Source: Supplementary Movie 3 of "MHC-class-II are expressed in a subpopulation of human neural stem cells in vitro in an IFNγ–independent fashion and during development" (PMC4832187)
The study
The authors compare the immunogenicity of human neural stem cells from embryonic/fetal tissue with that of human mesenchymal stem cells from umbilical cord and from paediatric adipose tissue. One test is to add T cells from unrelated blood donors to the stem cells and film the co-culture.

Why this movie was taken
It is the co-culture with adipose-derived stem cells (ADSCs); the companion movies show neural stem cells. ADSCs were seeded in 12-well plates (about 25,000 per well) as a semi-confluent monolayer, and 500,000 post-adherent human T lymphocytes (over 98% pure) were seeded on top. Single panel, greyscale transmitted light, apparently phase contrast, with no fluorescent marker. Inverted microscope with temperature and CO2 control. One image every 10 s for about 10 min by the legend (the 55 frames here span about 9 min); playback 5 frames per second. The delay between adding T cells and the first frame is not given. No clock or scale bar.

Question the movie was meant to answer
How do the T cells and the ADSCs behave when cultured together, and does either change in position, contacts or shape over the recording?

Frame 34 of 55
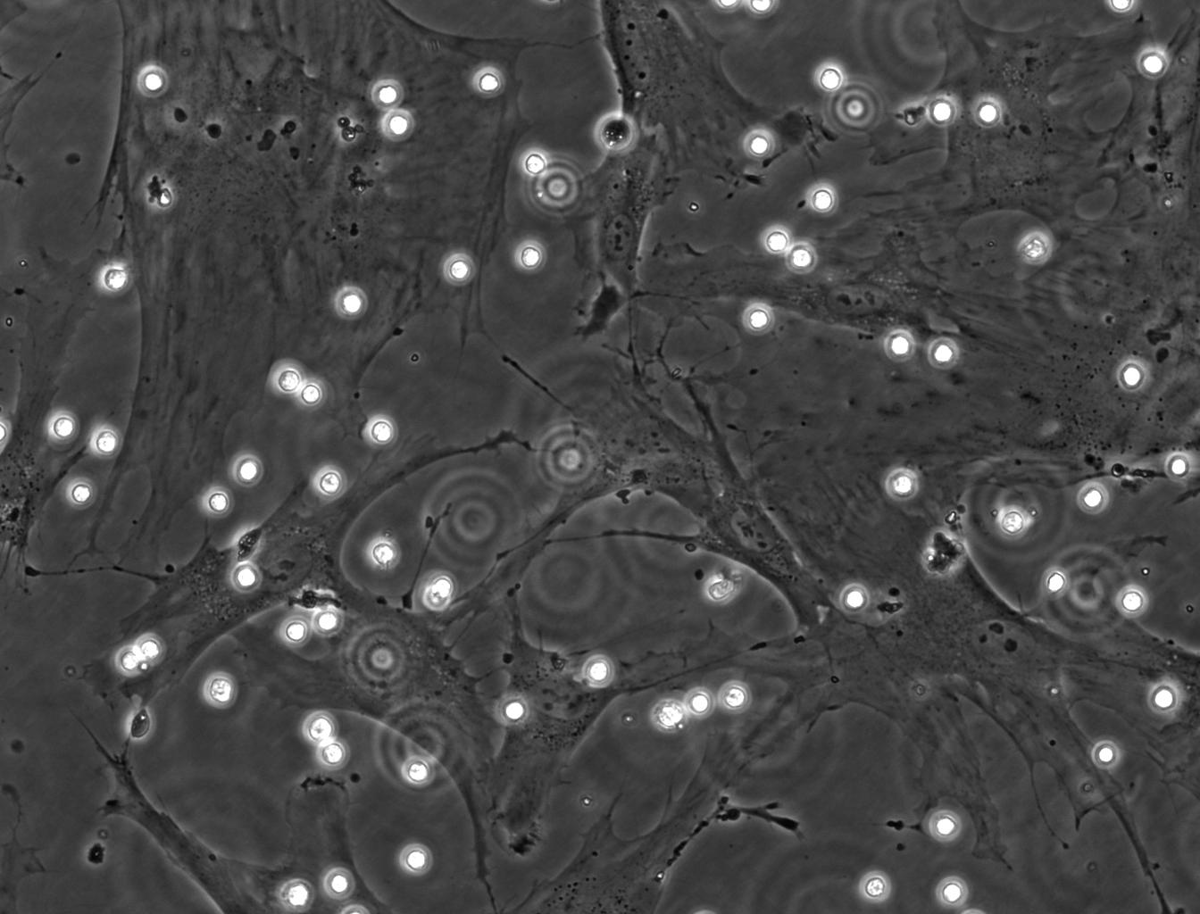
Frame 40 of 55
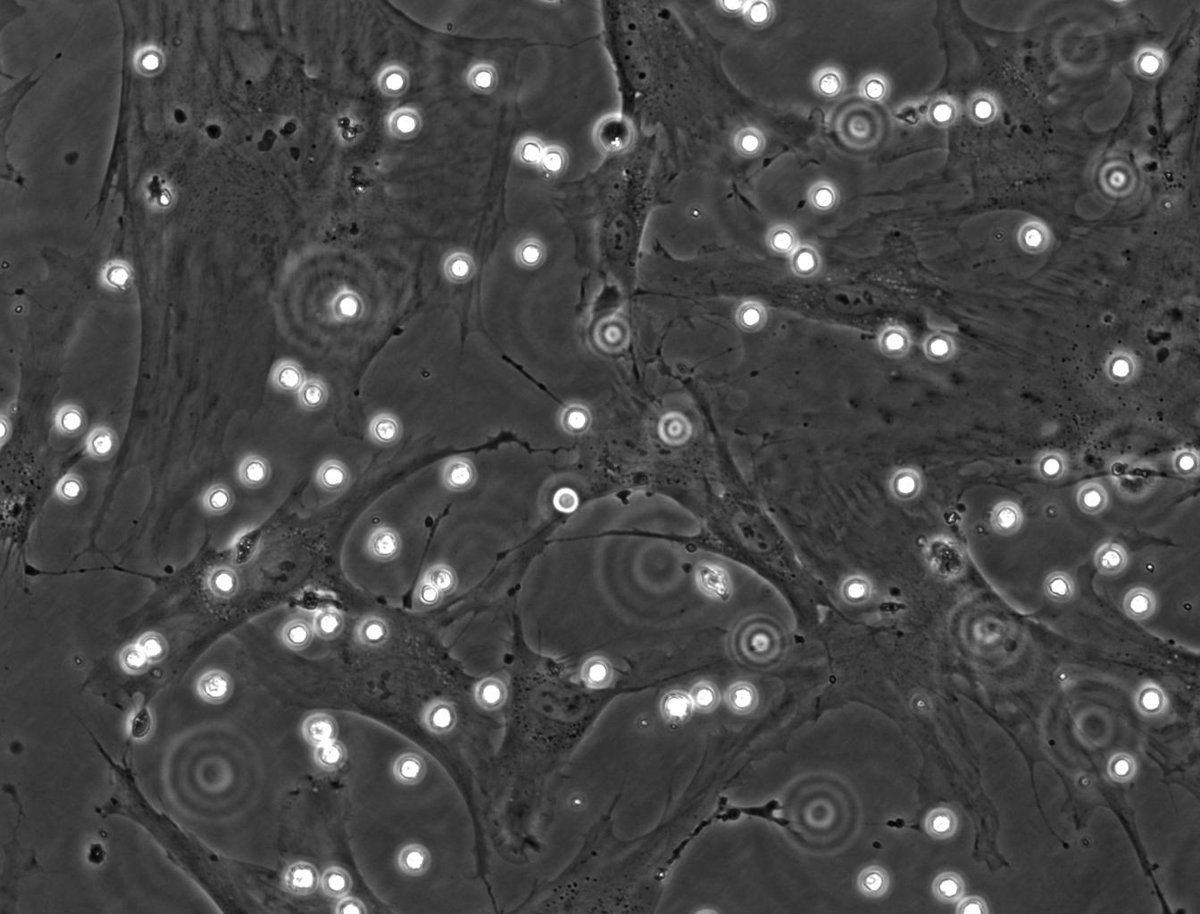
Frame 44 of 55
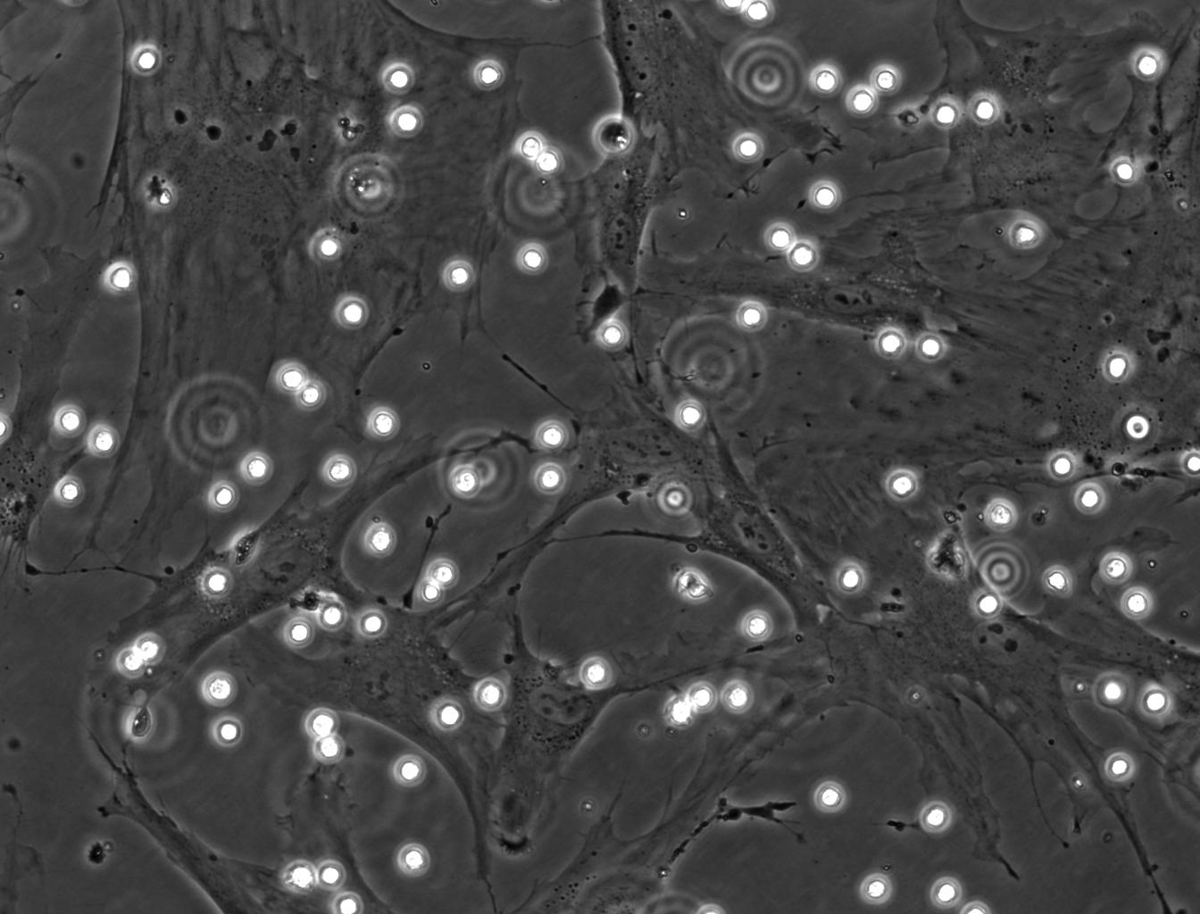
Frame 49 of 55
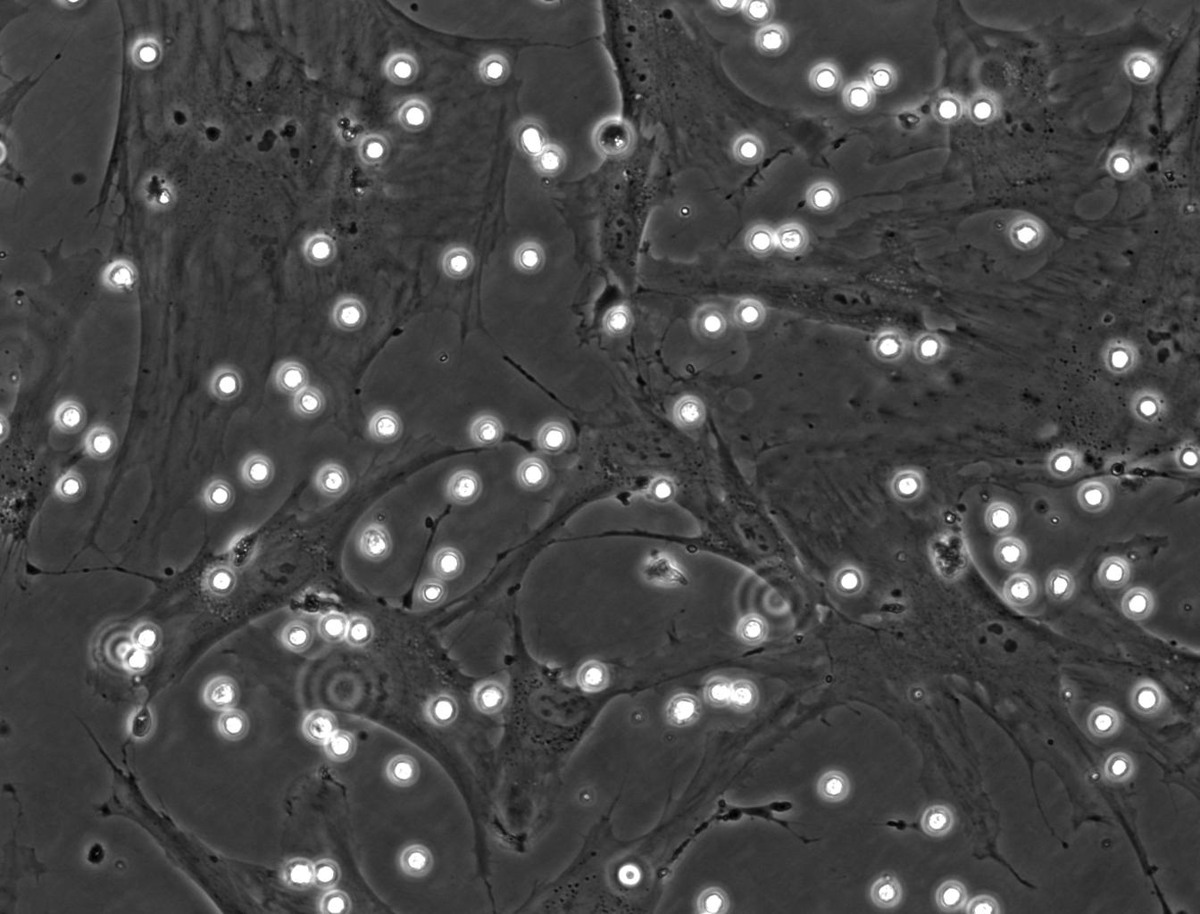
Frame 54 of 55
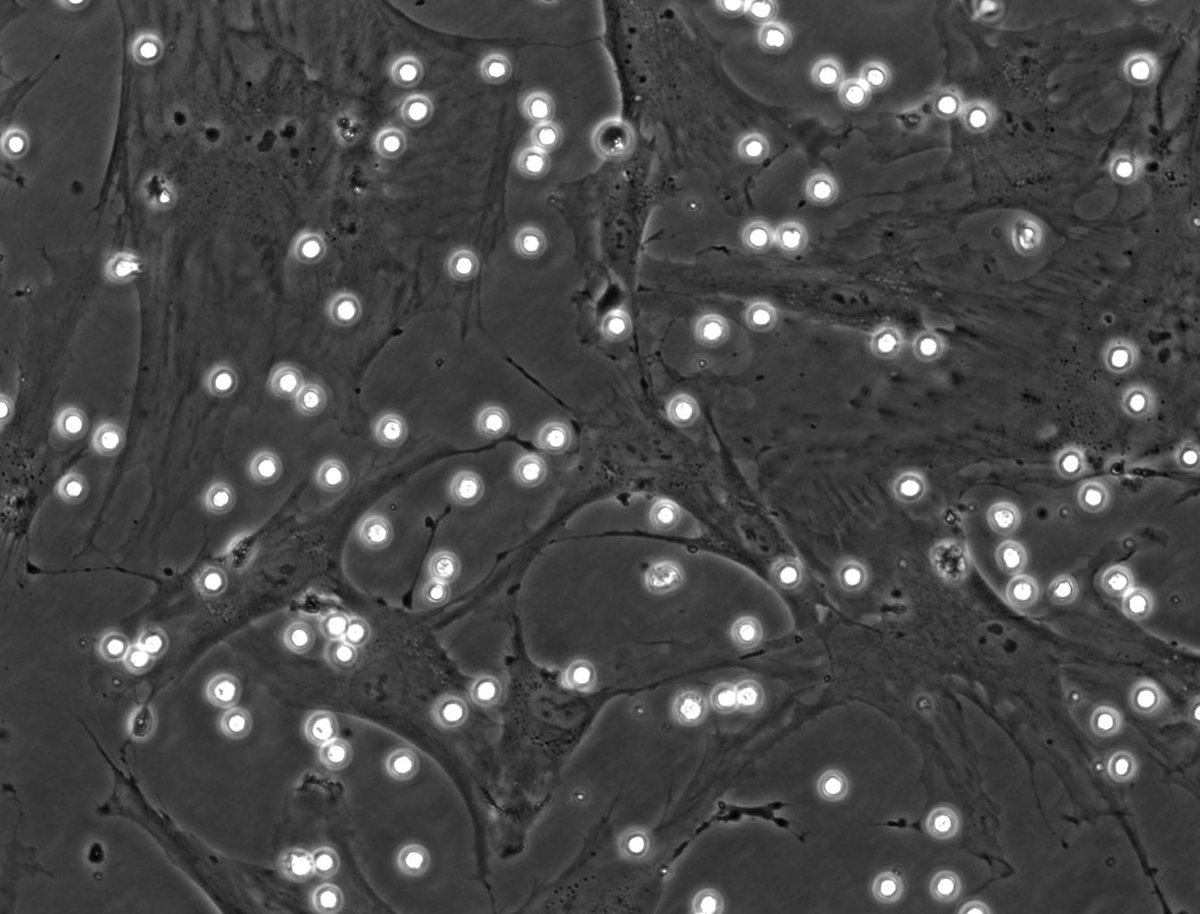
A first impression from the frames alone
One T cell crawls across, and partly against, the drift that carries suspended cells. Seen: while changing shape with a thin trailing tip, this T cell advances two to three diameters toward the left side of the gap, away from the right-hand stem-cell margin. Lymphocytes still sinking nearby drift upward and slightly rightward (for example frames 48-53 beside the same gap). Round settled cells nearby share neither its heading nor its distance. Movement that differs from the local current makes passive transport a poor explanation, and the notes did not make this comparison. Established: activated T cells can crawl on adhesive substrates, and on ICAM-1 some crawl against flow. Inference: this is probably active motility, perhaps by a pre-activated cell, with a flow-guided heading as a speculative extra. It is a single cell.

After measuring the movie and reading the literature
One immune cell crawls across a settling drift
Soon after landing, one irregular white blood cell crawls sideways across bare plastic while cells still sinking drift straight up the image; similar wandering cells appear in both companion movies, so this is ordinary crawling and not movement against a current.

The reader noticed an irregular cell in the bare gap under the ADSC arch and proposed that it crawls across, and partly against, the drift carrying suspended cells. One of one cell crawls; none goes against the drift. Cell viability, cell type and flow right at the plastic were not tested and cannot be from this file.

The cell sinks into focus at frames 29-30 and is round for a few frames. It then ruffles and from about frame 40 is elongated with a thin tail at its right-hand end. After removal of stage shift it moves 64 px left and 3 px up over frames 39-55, nearly all by frame 49. Sixty-five settled cells tracked over the same interval share no direction, median 7 px, maximum 29 px; that linker favours slow cells, and a looser one found three tracks at 41-44 px. Sinking cells in that period move straight up at about 13 px per frame. The path lies 79-87 degrees from that drift, slightly downstream. The reader's up-right drift belongs to earlier frames.

Two facts about the file matter. Frame 1 is not the start: it is crowded with settled cells, frame 2 is empty, and frame 1 matches frame 55 best. In it an irregular tailed cell sits at the left edge of the gap with a dark particle behind it; most simply the same cell, having crossed (inference). Several intervals are also longer than others, including frames 40 and 41 where the cell seems fastest, so speeds are upper estimates.

Is it special? No. Only two clearly irregular cells are present among roughly 75-80 at frame 55, and the other stays put, but another polarised cell crawls up-right in frames 4-19. Both companion movies show such cells on bare plastic, one lobed within about five frames of landing, and Fig. 4B shows unlabelled irregular cells at 30 minutes. Upstream guidance is known at 100-800 per second shear; drift here is far weaker (inference). Non-contacting T cells among mesenchymal stem cells are reported at 6-7 um/min, close to my rough 7 um/min.

The paper says ADSCs evoked no T cell response and does not discuss crawling. A spontaneously motile minority fits that, since the crawling is on bare plastic. Conclusion: active crawling by one cell, a known behaviour, with no evidence of flow guidance.

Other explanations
1. Flow-guided (upstream) crawling: about 2%. For: CD4 T cells crawl upstream on ICAM-1. Against: 0 of 1 cell heads upstream; published shear was 100-800 per s, whereas drift here is about 13 px per frame, roughly 0.4 um/s (inference), a far lower shear. Perpendicular migration on endothelial ICAM-2 is described, but one cell cannot test it.
2. Passive transport by a near-surface current: about 5%. For: the dark particle beside the cell shifts left about 25 px in frames 29-37, before the cell does. Against: settled cells show no mean leftward motion; the particle later stays at the cell's front and in frame 1 a similar one lies behind it, as if pulled then released (inference). A test with other dark spots (283 spots, median 0, 9 moved over 8 px) is not usable: most are fixed structures and it missed the carried particle, its positive control.
3. Blebbing or dying cell rocking in place: about 3%. Against: sustained net displacement with the tail behind. No dye, so not excluded. The second irregular cell may be of this kind.
4. Stage or registration artefact: below 1%.
5. Attraction or repulsion by the ADSC margin: about 5%; one cell, no test.
6. Contaminating non-T leukocyte: about 35%, compatible with the best explanation.

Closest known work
Nearest: PMC5259742 (opened): time-lapse of MSCs with T cells; non-contacting T cells move freely at 6-7 um/min, contacting ones at 2-3 um/min. Same: T cells wandering between mesenchymal stem cells at similar estimated speed. Differs: mouse MRL.Fas-lpr T cells and bone-marrow MSCs, 2 min frames, 6 h. Left as new: only that one unlabelled human cell did so beside human ADSCs within minutes of landing, which is not a new phenomenon.
PMC6527389 (opened): human CD4 T cells crawl upstream on ICAM-1 at 100 per s, downstream on VCAM-1, later more randomly on HUVEC. Differs: real shear, defined ligand, upstream.
PMC10651737 (opened): review; T cells on ICAM-1 move at random unless flow is on.
PMC3131241 (opened): 18% of human T-lymphoblasts polarised without chemokine; cultured cells, scored after fixation.
PMC3552278: tried, not in the open collection.

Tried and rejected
Two first trackers caught the bright arch edge and a third mixed it in; subtracting the pre-landing background fixed this. The particle auto-track jumped to a fixed ring near frame 46, so later positions are by eye. The second crawler's auto-track is unreliable after frame 7. Irregular-versus-round counts in Movies 1 and 2 did not separate movers (median net 26.7 v 24.7 and 25.4 v 21.0 px; in the main movie 8.4 irregular v 13.1 round, against the reading), so they are not used and repetition rests on visible sequences. Dark-spot flow test failed its positive control. A batch tracker returned nothing. Low-contrast landmark fits in a check are not relied on.

